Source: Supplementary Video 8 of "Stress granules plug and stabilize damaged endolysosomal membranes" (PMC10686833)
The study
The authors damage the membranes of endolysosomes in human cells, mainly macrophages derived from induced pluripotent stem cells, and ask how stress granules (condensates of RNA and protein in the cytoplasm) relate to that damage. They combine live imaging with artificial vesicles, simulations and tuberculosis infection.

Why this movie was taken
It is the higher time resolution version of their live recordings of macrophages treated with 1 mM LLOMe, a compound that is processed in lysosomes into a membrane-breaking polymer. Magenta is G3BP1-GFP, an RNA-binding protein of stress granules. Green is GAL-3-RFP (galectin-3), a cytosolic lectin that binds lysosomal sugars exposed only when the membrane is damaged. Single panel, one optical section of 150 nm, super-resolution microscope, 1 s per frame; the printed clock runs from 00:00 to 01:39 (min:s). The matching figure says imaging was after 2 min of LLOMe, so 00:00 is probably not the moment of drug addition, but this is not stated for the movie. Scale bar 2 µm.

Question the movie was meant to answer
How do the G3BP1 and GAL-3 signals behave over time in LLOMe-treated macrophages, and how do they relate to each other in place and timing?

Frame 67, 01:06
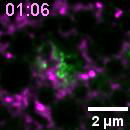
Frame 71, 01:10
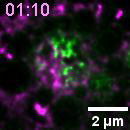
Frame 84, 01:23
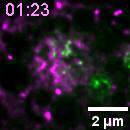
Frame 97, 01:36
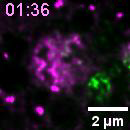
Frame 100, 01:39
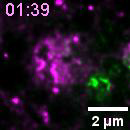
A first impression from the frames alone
GAL-3 fades in place while the labelled structures keep their shape and come to carry mainly G3BP1. Seen: the hook-shaped clump and the isolated spot stay in nearly the same place and outline from about 01:10 to 01:36. Their signal goes from GAL-3-dominated (01:10 to 01:16), to mixed (about 01:22 to 01:30), to weak and mostly G3BP1 (01:36 to 01:39). Inference: dispersing membrane or drift out of the section should blur, move or remove the shape, so GAL-3 seems to be lost from a stable structure while G3BP1 stays or builds up on it. This could be a local handover, in which G3BP1 material coats the torn membrane and masks or displaces the lectin, or the remnant may be acidified or proteolysed. The simpler explanation is RFP bleaching or quenching over constant G3BP1. The neighbour's GAL-3 gain over the same period argues against bleaching as the whole cause but does not exclude it, because new binding there could outweigh bleaching. The earlier notes describe the fading but not the preserved shape.

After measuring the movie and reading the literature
Damage sensor fades from one stable vacuole remnant
In one burst vacuole, the damage-sensing protein galectin-3 fades within about 20 seconds from structures that stay in place and keep the stress-granule protein already on them; why it fades is untested.

The deciding tests of cause (bleaching control, membrane label, raw data, G3BP-deficient cells at 1 s) cannot be run here, and everything below rests on one ruptured vacuole.

When the central vacuole bursts at about 01:06, galectin-3 floods onto internal strands and G3BP1 follows over some ten seconds. The reader saw galectin-3 then fade while the strands hold their shape and end up mostly G3BP1. The pixels support this in 4 of 4 structures. The pattern correlates with itself at 0.98 early and 0.75 at the end, after a drift of at most two pixels that neighbours share. Galectin-3 falls from 193 to 58 in the hook and 133 to 55 in the spot. Late G3BP1 still carries an imprint of the early galectin shape (r=0.41, null 0.01 +/- 0.14), more than compression crosstalk would make.

The interpretation holds in part. G3BP1 loads mainly before the fade, and its contrast is then flat (38.7 to 38.0 in the hook): it stays rather than builds up. Galectin-3 is lost as fast where G3BP1 is low as where it is high (17, 17, 19 s). A raw link between G3BP1 arrival and loss disappears after controlling for galectin arrival and position, and the sign of the rate relation depends on crosstalk correction. Two followed spots of an earlier burst fade with little G3BP1. Videos 1 and 2 show no G3BP1 dependence; in Video 3 a G3BP1-negative ring fades too, slightly less than the G3BP1-rich vesicle. Handover is unlikely, not excluded.

Bleaching exists but looks too slow: rundown of 65-96 s predicts about three quarters kept over 20 s, against 0.30 measured, while the neighbour gains galectin-3. There is no dose control. Depth change remains open; retained G3BP1 contrast argues against it.

The best reading, about 50%, is transient galectin-3 binding, lost by unbinding or loss of ligands, independent of G3BP1. That cause is inferred. It is not general: vesicles in Video 1 keep a median 0.89 over minutes, Video 4's large vesicle holds steady, and Fig. 1a vesicles stay positive.

The paper shows this event in Fig. 1h, stopping before the clear loss, and plots 30 events only to a plateau in Fig. 1i. Text passages and review file address arrival order. The nearest paper opened, PMC13542199, reports loss of galectin-3 puncta over hours and fast exchange. Loss in seconds from a preserved remnant was not found in a limited search.

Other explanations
1. Local handover (G3BP1 displaces or masks GAL-3), about 8%. FOR: place by place, G3BP1 arrival time correlates with GAL-3 peak (rho 0.67) and half-loss time (0.44); in Video 3 the G3BP1-rich vesicle falls a little more (156->95) than the G3BP1-negative ring (97->70) over f15-20 (n=1 each); with a crosstalk correction, loss rate rises slightly with G3BP1 (rho +0.16). AGAINST: the timing link vanishes after controlling for GAL-3 arrival and position (0.02 and -0.06); without the crosstalk correction the rate relation is -0.19; pixels gaining most G3BP1 keep more GAL-3 (rho +0.36, partly open to crosstalk); Videos 1 (p=0.29, n=85) and 2 (p=0.25, n=15 including one scale-bar track) show no dependence.
2. RFP bleaching as main cause, about 15%. FOR: real rundown; mean green 31.7->16.4 over f1-64 (time constant about 96 s, partly G3BP1 bleed-through); Video 1 nuclear GAL-3 57->31 over 22 frames. AGAINST: a dim cytosol patch falls 16.3->11.8 over f79-100 (about 65 s). 65-96 s predicts 0.73-0.81 kept over 20 s; the hook keeps 0.30. The neighbour gains 107->194, though new binding can outweigh bleaching.
3. Depth change or collapse out of the thin section, about 17%. FOR: single section; shape correlation falls to 0.75. AGAINST: G3BP1 on the same structures keeps contrast, the neighbour stays sharp; the two labels could still sit at different depths.
4. Depletion or redistribution of free GAL-3, degradation or quenching, about 10% together. Section totals do not balance: the vacuole loses ~111k units over f79-100, the neighbour gains ~11k. Acid should dim GFP before RFP (established knowledge), opposite to what is seen.

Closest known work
Nearest opened: PMC13542199: after LLOMe, Gal-3 puncta gradually disappear over a 4 h chase with release from the cell; Gal-3 condensates exchange by FRAP; a fraction of Gal-3 quickly leaves LAMP1-coated sensors. Same: Gal-3 at damaged lysosomes is dynamic and is lost. Differs: hours, puncta, no G3BP1. What is left as new: one vacuole losing GAL-3 in about 20 s from a remnant that keeps its shape and G3BP1.
PMC10686833 (opened): same movie; arrival order and plugging, not the later fade.
PMC7156650 (opened): live galectin recruitment to damaged vesicles; no decay from a preserved remnant in the passages read.
PMC12217163 (opened): single-vesicle galectin-9 recruitment with RNA release; no G3BP1, no such fade in the passages read.
PMC13358411 (abstract only): Gal3 removal during recovery depends on RNF115.
PMC11649789 (abstract only): galectin-3 inhibits stress-granule signalling at damaged lysosomes; not a local swap.

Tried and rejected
Compression crosstalk as source of the G3BP1 imprint: too small (a check simulation, neighbour control). Drift as the reason for loss: loss persists with drift-following masks. G3BP1 front triggering loss: raw rho 0.44-0.67, near zero after controls. G3BP1-dependent loss elsewhere: none in Videos 1 and 2; Video 2 has brightness jumps, only 2 low-G3BP1 tracks, and one of 15 tracks is the static scale-bar label. In Video 1 G3BP1-rich vesicles keep more (median 0.98) than G3BP1-poor ones (0.75), not significant (p=0.31). A general claim of fast GAL-3 loss: rejected, Videos 1 and 4 and Fig. 1a, 1i speak against it.

